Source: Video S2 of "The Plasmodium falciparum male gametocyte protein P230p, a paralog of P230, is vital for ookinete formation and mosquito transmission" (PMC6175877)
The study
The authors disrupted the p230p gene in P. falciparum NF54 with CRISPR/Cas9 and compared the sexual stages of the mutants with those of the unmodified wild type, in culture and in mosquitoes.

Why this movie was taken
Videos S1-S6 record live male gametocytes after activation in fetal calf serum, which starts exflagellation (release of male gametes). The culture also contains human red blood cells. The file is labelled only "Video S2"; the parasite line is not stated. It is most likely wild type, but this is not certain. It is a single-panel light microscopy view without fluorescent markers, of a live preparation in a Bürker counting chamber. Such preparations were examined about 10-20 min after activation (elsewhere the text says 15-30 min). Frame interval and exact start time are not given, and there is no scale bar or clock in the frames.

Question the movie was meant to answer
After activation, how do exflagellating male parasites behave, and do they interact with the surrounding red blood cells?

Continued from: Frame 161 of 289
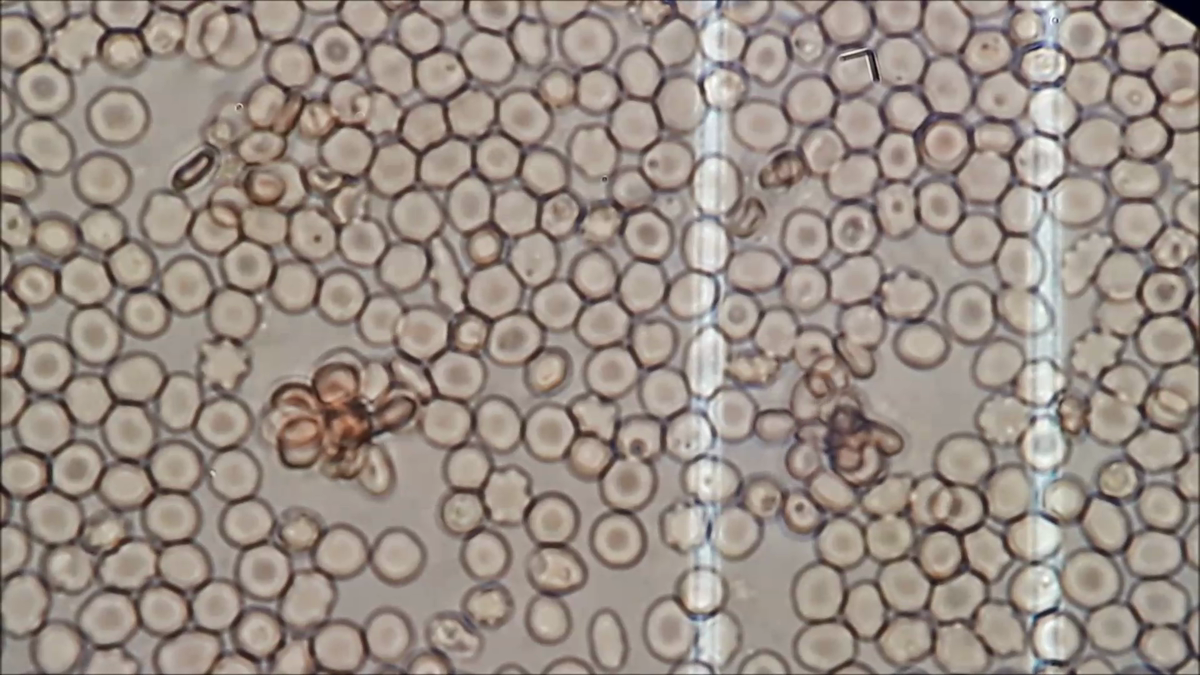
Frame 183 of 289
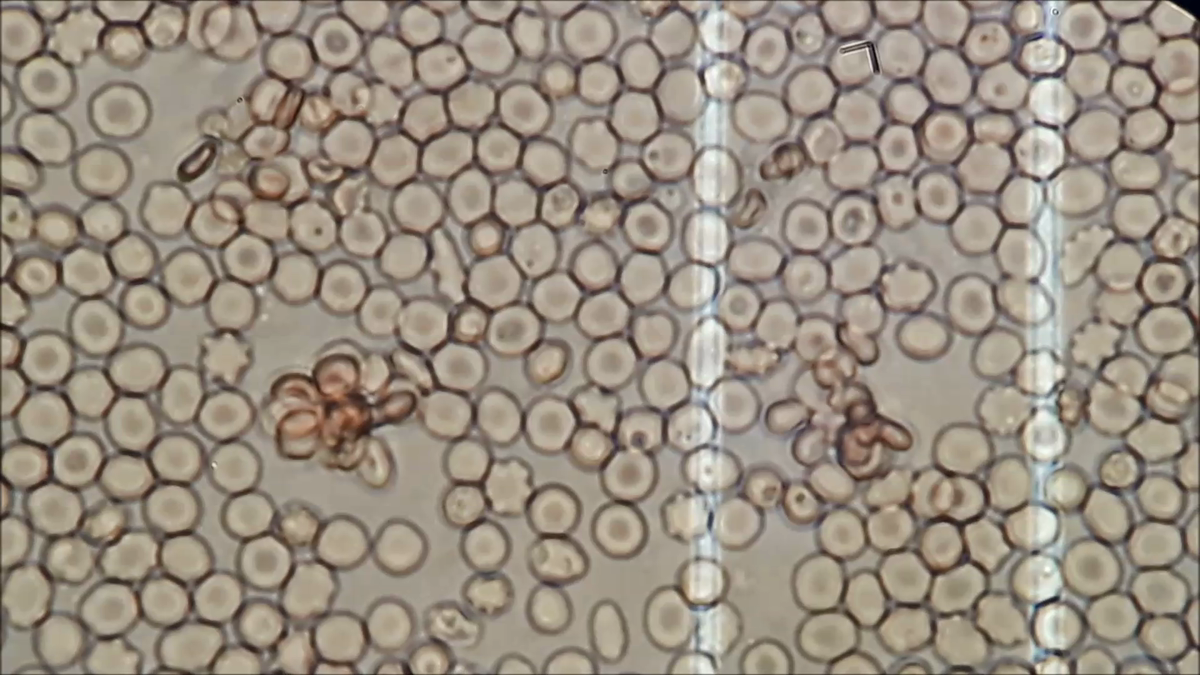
The male presumed to lie in the smaller exflagellation centre keeps redistributing its red cells, more strongly late in the interval. The finger-like cell goes from a short, nearly straight projection to a longer, slanted one with a clear edge. The cells between the core and the upper pair line up into a more continuous, narrow chain, so this link persists under strain. On the opposite side, the outlying oval cell becomes larger and more oblique and separates again from its flat neighbour, ending slightly closer to the core. This revives the hint of inward traction, but tilting alone could produce much of it. Several bound gametes bending in different directions could explain these changes. Part of the clearer outline of the core is refocusing, and no flagellum is resolved.

In the looser group, the outermost edge-on cell and the pale body beside it jolt together late in the interval, and another red cell turns from oblique to nearly edge-on and stays there. Joint movement around a flickering body fits pulling by a hidden male better than passive tumbling. The larger centre keeps its petals, and no red cell clearly joins or leaves either compact cluster.

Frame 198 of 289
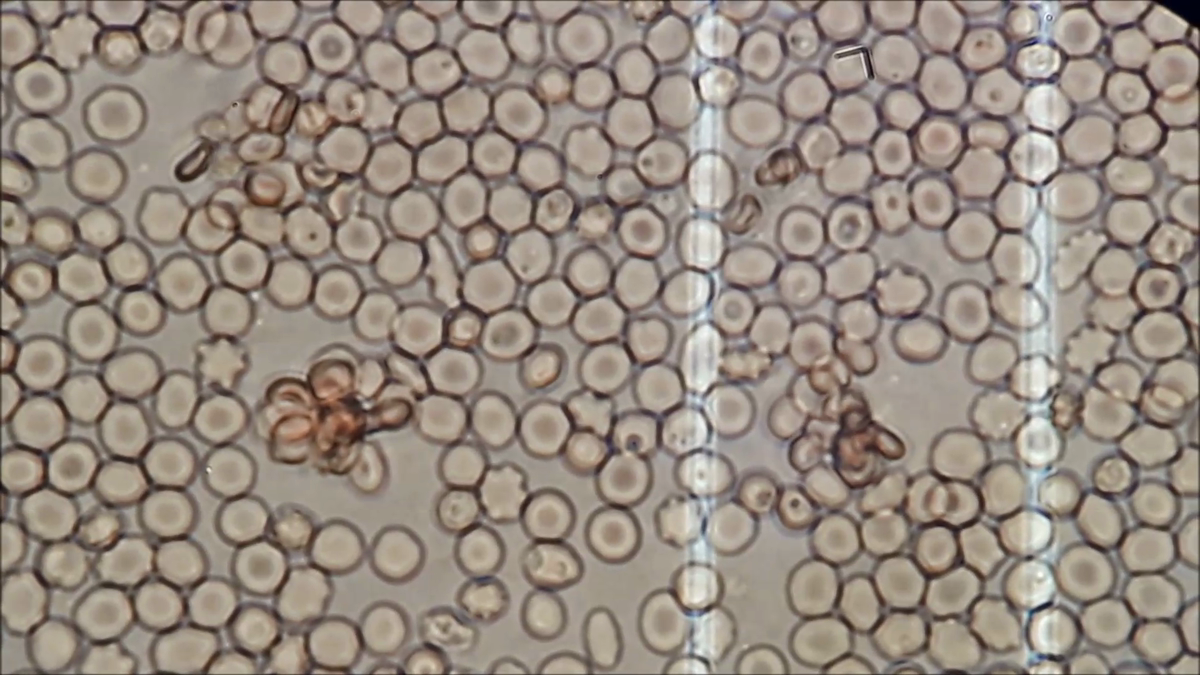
The male presumed to lie in the smaller exflagellation centre keeps its red cells under modest strain, with no large swing this time. The finger-like cell stays slanted into the cell-poor space, its outline only fluctuating, while the cells stacked above it shift their overlap, so that one stands out as a dark, rounded knob on top of the core. On the opposite side, the outlying oval cell turns to a paler, more upright profile and sits slightly nearer the core, though its flat neighbour moves only with the monolayer. This modestly supports the earlier hint of inward traction, probably by a bound gamete bending its axoneme, but rotation alone could narrow the gap, and no flagellum is resolved.

The chain to the upper pair holds. The larger centre keeps its petals, and red cells bordering the cell-poor space come no closer, so existing contacts persist without clear new recruitment. In the looser group, the outermost edge-on cell shifts in a single step midway through the interval, just as the pale body beside it changes most, so a pull from a beating male is likelier than slow tipping or refocusing.

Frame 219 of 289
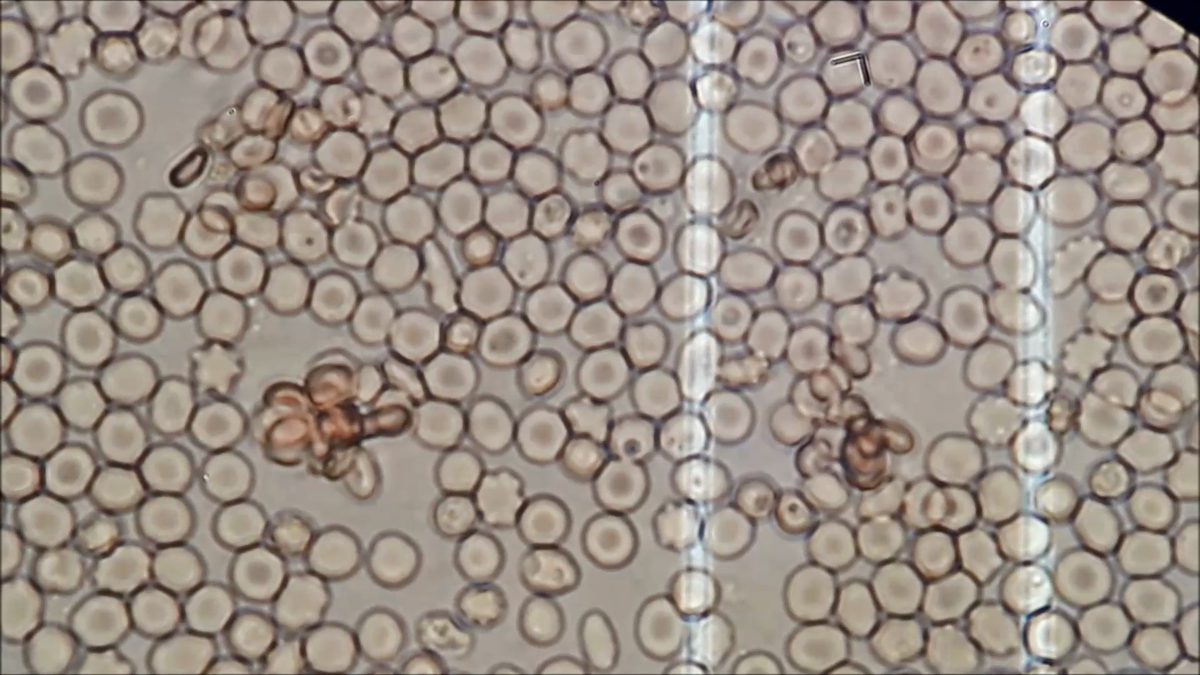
The male presumed to lie in the smaller exflagellation centre moves its finger-like red cell again, mostly late in the interval. The cell holds its steep slant with small fluctuations, then levels out and becomes paler and broader, reversing part of its earlier tilt. The cells at its base close into a more rounded, compact core, and the pale cells on the opposite side keep changing overlap. Such reversible tilting of a firmly held cell fits attached gametes changing the direction of pull as their axonemes bend. Release of strain or passive rocking could contribute, and no flagellum is resolved.

The outlying oval cell shows little further approach, so sustained inward recruitment remains unsupported. The chain to the upper pair stays connected. In the larger centre, the lowest petal shrinks as it tilts while the others stay in place.

In the looser group, the red cell that had turned on edge deep in the group opens back to an oblique, paler view late on, while the outermost cell stays dark and edge-on beside the flickering pale body. The reversal alone could be tumbling, but the steady flicker next to it favours an active male.

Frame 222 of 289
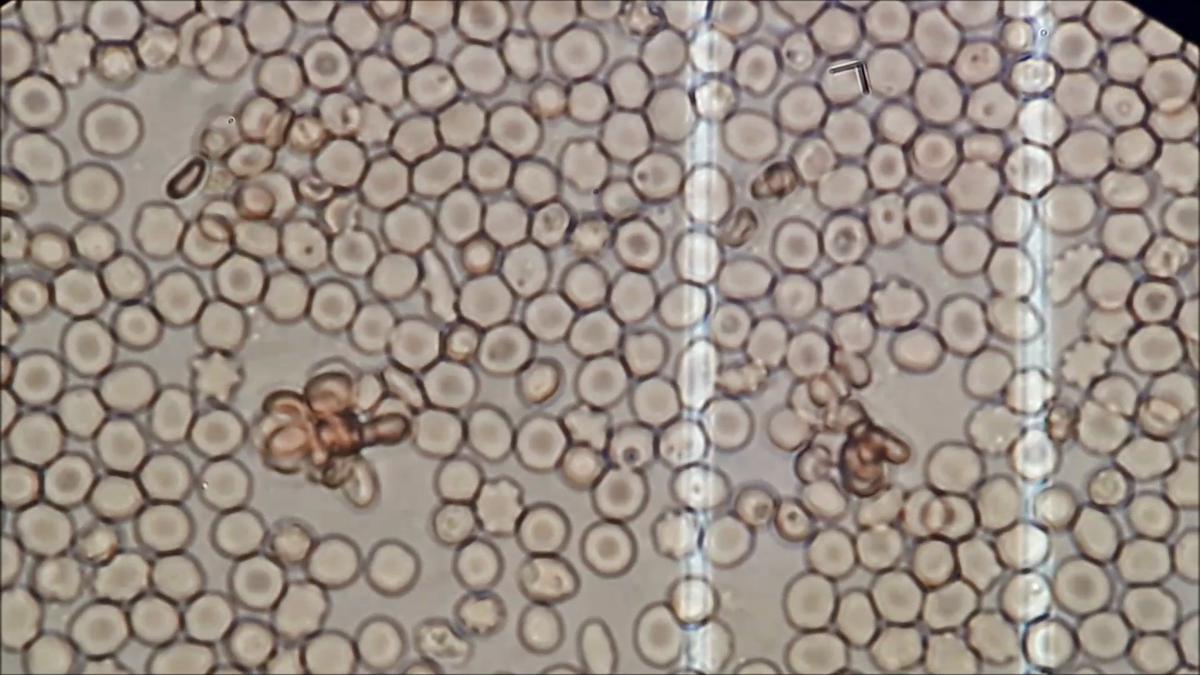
The male presumed to lie in the smaller exflagellation centre tips its finger-like red cell back almost at once. The pale, nearly level profile reached at the last note becomes darker and slanted again within the first frame or two, then holds that angle. The cells at its base also shift their overlap around the core. The levelling was therefore brief, not a lasting release of strain. Repeated quick switches between a level and a slanted pose fit a firmly attached cell being pulled by gametes whose axonemes bend in changing directions, although rocking about a passive contact could look similar. No flagellum is resolved.

In the larger centre, the petals facing the monolayer shift their overlap slightly but stay in place, while the crenated and flat cells beside them keep their spacing. In the looser group, the dark edge-on cell opens slightly further toward an oblique view, which does not separate weak traction from tumbling. No red cell clearly joins or leaves either compact cluster.

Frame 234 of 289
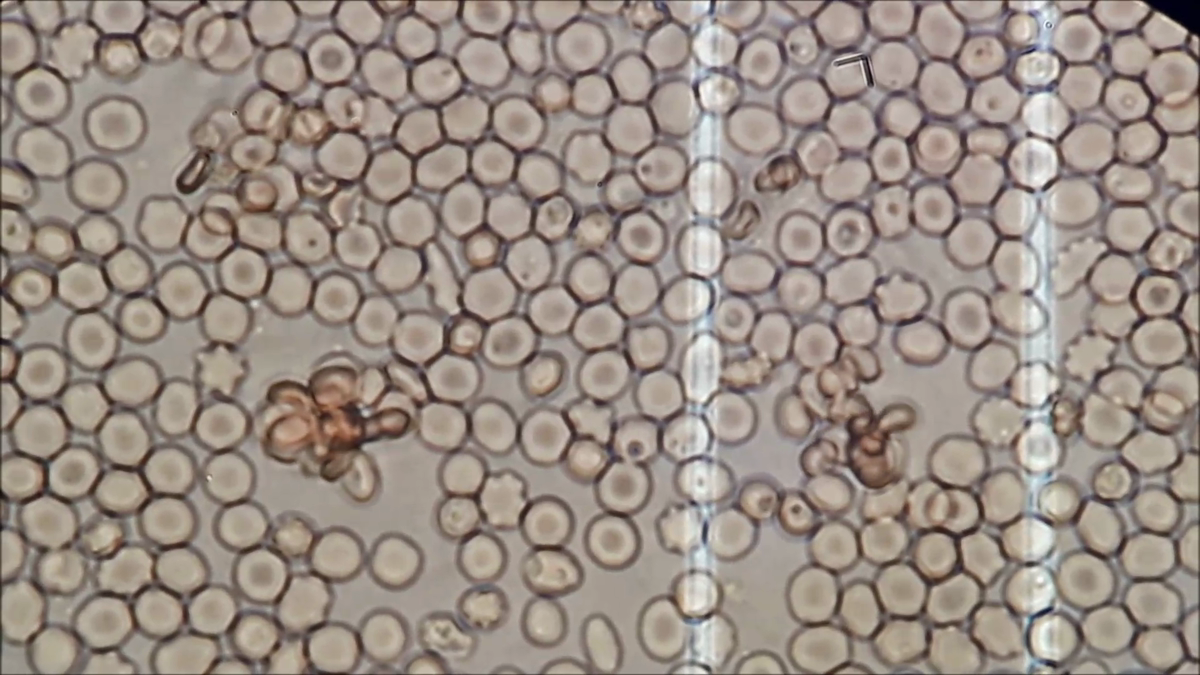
The male presumed to lie in the smaller exflagellation centre swings its finger-like red cell through a face-on view, one of the clearest single-cell movements so far. The cell first shortens from its dark slanted profile, then opens within a few frames into a broad, pale, nearly round disc beside the core. It narrows again and ends as a finger angled the opposite way, toward the upper pair. Whether it turned right over or rocked back cannot be told, but the finger is mainly a disc seen edge-on, tilted more than stretched.

The cell stays attached by its base throughout, while the core beneath lengthens and changes its overlaps and the flat cells bordering the space hold still. On the opposite side, the outlying cell, until now a pale, nearly round face, begins to turn toward an upright, narrower profile at the end. Turns this local fit torque from bound gametes bending their axonemes, acting through flexible contacts. Passive tipping is less likely but not excluded, and no flagellum is resolved.

The larger centre keeps its petals, but beneath its core a small cell shifts abruptly and becomes a darker, tilted profile, so this centre is slow and not still. In the looser group, the outermost edge-on cell only changes its angle slightly. No red cell clearly joins or leaves either compact cluster.

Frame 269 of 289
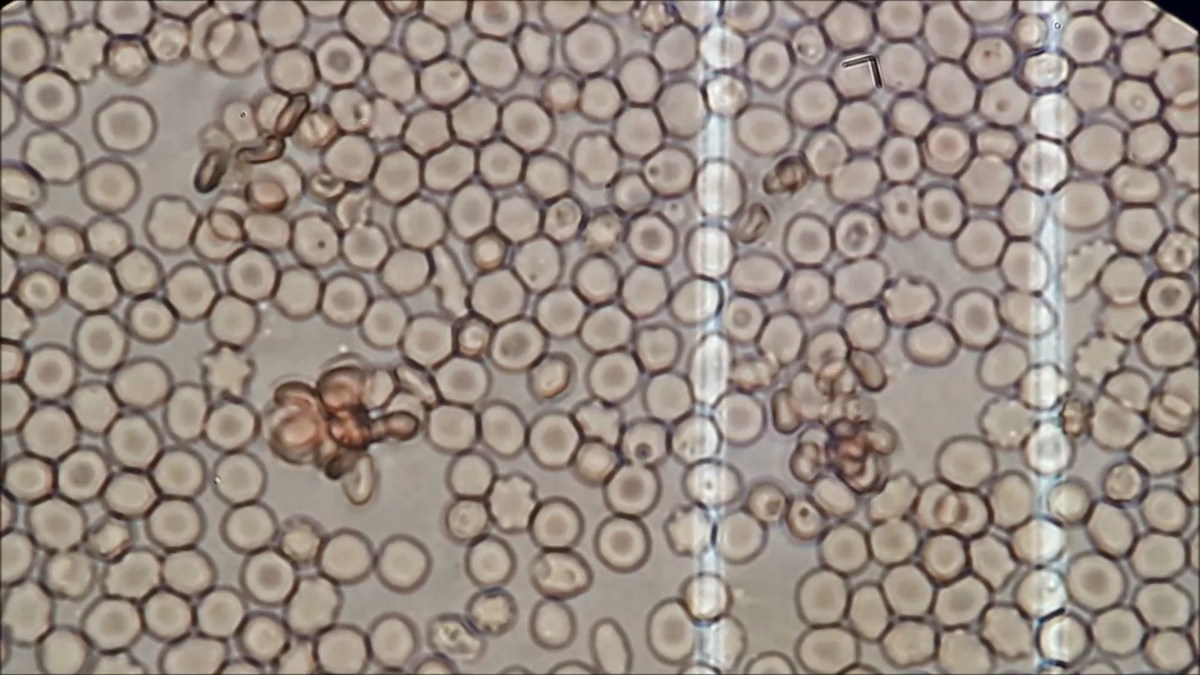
The looser group now gives its strongest sign of a live pull. A middle cell first opens to a face-on view; past the middle of the interval it turns on edge within a few frames, almost together with a neighbour, making a dark, bent chain that reaches toward the already upright outer cell and persists while the flat neighbours hold still. Such abrupt, joint turning, beside the pale body that keeps flickering, fits a hidden gamete bending across several bound cells, although red cells stuck to one another might tip together.

The male presumed to lie in the smaller centre swings its finger-like cell repeatedly, first toward the monolayer below, then outward, and finally folds it against the core. On the opposite side, the outlying cell turns fully on edge early on, standing clear of its flat neighbour. Late on, the core shifts by about half a cell width toward the pale cells and closes the gap, and the outlying cell is carried the same way, back almost to its flat neighbour. The whole group therefore swings together, which fits linked red cells moved by axonemal bending but is the opposite of inward recruitment for that outer cell. The chain to the upper pair holds.

The larger centre keeps its petals. No flagellum is resolved, and no red cell clearly joins or leaves either compact cluster.

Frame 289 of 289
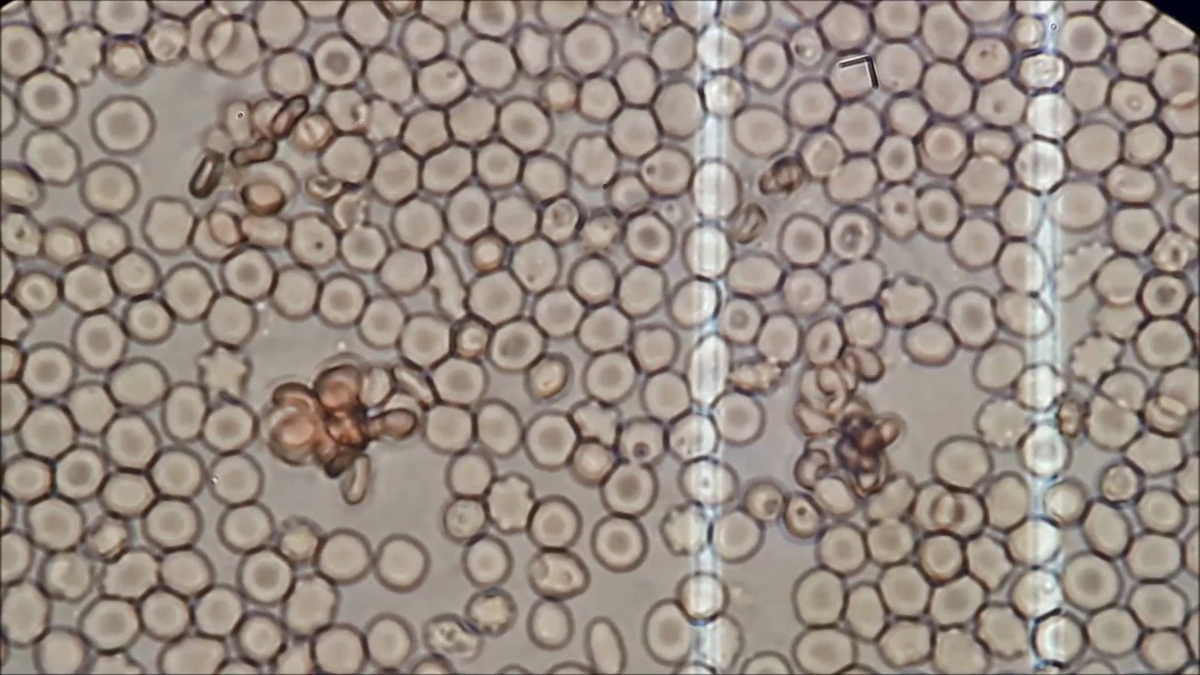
The male presumed to lie in the smaller exflagellation centre now draws its outlying red cell inward. The upright cell opposite the finger turns paler and moves by about half a cell width in among the cells beside the core, leaving a wide gap to its flat neighbour, which stays put. Part of this only reverses its recent swing outward, but it ends nearer the core than at any earlier point, so rotation alone explains it poorly and traction fits well. The finger-like cell springs out edge-on, then shortens and stays angled slightly upward. In the chain above, cells re-stack into overlapping rings, and one at its far end tilts into a narrower oval, so force probably travels through linked cells.

The looser group's chain stays on edge but straightens and partly opens, and the pale body among its cells still flickers, so a third active male there is probable though not proven. The larger centre keeps its petals.

Over the movie, bound red cells are repeatedly moved and clearly retained, fitting adhesion to beating gametes. No flagellum is resolved, so gamete contact and the parasite line remain inferences.

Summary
Activated *P. falciparum* males are known to build axonemes and release flagellated gametes that adhere to nearby red cells, forming exflagellation centres. Here two compact red-cell clusters and a looser group already exist at frame 1, so their assembly was not filmed. From frames 1-8 on, grouped cells shift locally while flat neighbours move only with the view, probably because gametes bend hidden axonemes. Frame-to-frame change, compared with the undisturbed monolayer, is about 15 times greater in the smaller cluster, 9 times in the looser group and twice in the larger cluster. In the smaller cluster the finger-like cell swings abruptly at frames 82-84, tilts reversibly at 214-222 and passes through a disc view at 226-234, and an outlying cell snaps away from its flat neighbour at 94-96. At 252-268 core and outlying cell swing together toward that neighbour; at 268-289 the outlying cell moves back in, further than before. In the looser group a pale body flickers throughout, the outermost cell turns on edge at 21-31, and two more follow at 253-260. The larger cluster keeps its petals, with slow turning of its lowest cell, its monolayer-side cell and the small cells beneath its core. No clear detachment is seen. Real times are unknown.

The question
The movie answers partly. Red cells in the groups stay attached while being repeatedly moved, which fits exflagellating males binding surrounding red cells. The best evidence is the finger cell's reversals, the single-step jump of the outlying cell (94-96) and the joint turning in the looser group (253-260), all beside nearly still neighbours. Retention is clearer than recruitment: the outlying cell moves inward in steps but also swings back, and it may already have been tethered. Video S1 shows the same field, probably earlier; there a flat, free cell in the space beside the smaller cluster tips on edge and ends against the cluster, which is better evidence of recruitment. In Videos S4 and S6, whose lines are also unstated, small granular bodies move among red cells without gathering them, so moving bodies and red-cell clusters do not always go together. No flagellum, free gamete or gamete-red cell contact is resolved here, so red cells sticking to each other could contribute. Without a confirmed line, the movie cannot show whether P230p is needed.

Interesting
1. For most of the movie the finger cell switches quickly between poses and holds each for many frames; from about frame 226 to 270 it switches much more often. Its net motion may reflect changes in which gametes pull, or slip at the contact, and not single beats. Confidence is moderate for the switching and low for the cause. High-speed phase contrast with labelled axonemes could relate beat direction to pose.

2. The three groups differ in activity, and the most tightly packed, the larger cluster, is the quietest. Its male may be nearly spent, have fewer beating gametes or carry more load. Confidence is high for the difference and low for the cause. Filming from activation, counting gametes and then inhibiting dynein would separate motor output from adhesion.

3. Connected cells move together in the chain beside the smaller cluster and, late on, in the looser group, so force may pass between red cells without a gamete touching each one. Confidence is moderate for the joint movement and low for its route. Three-dimensional imaging with gamete and red-cell membrane labels, plus optical-tweezer pulls on single cells, could test this.

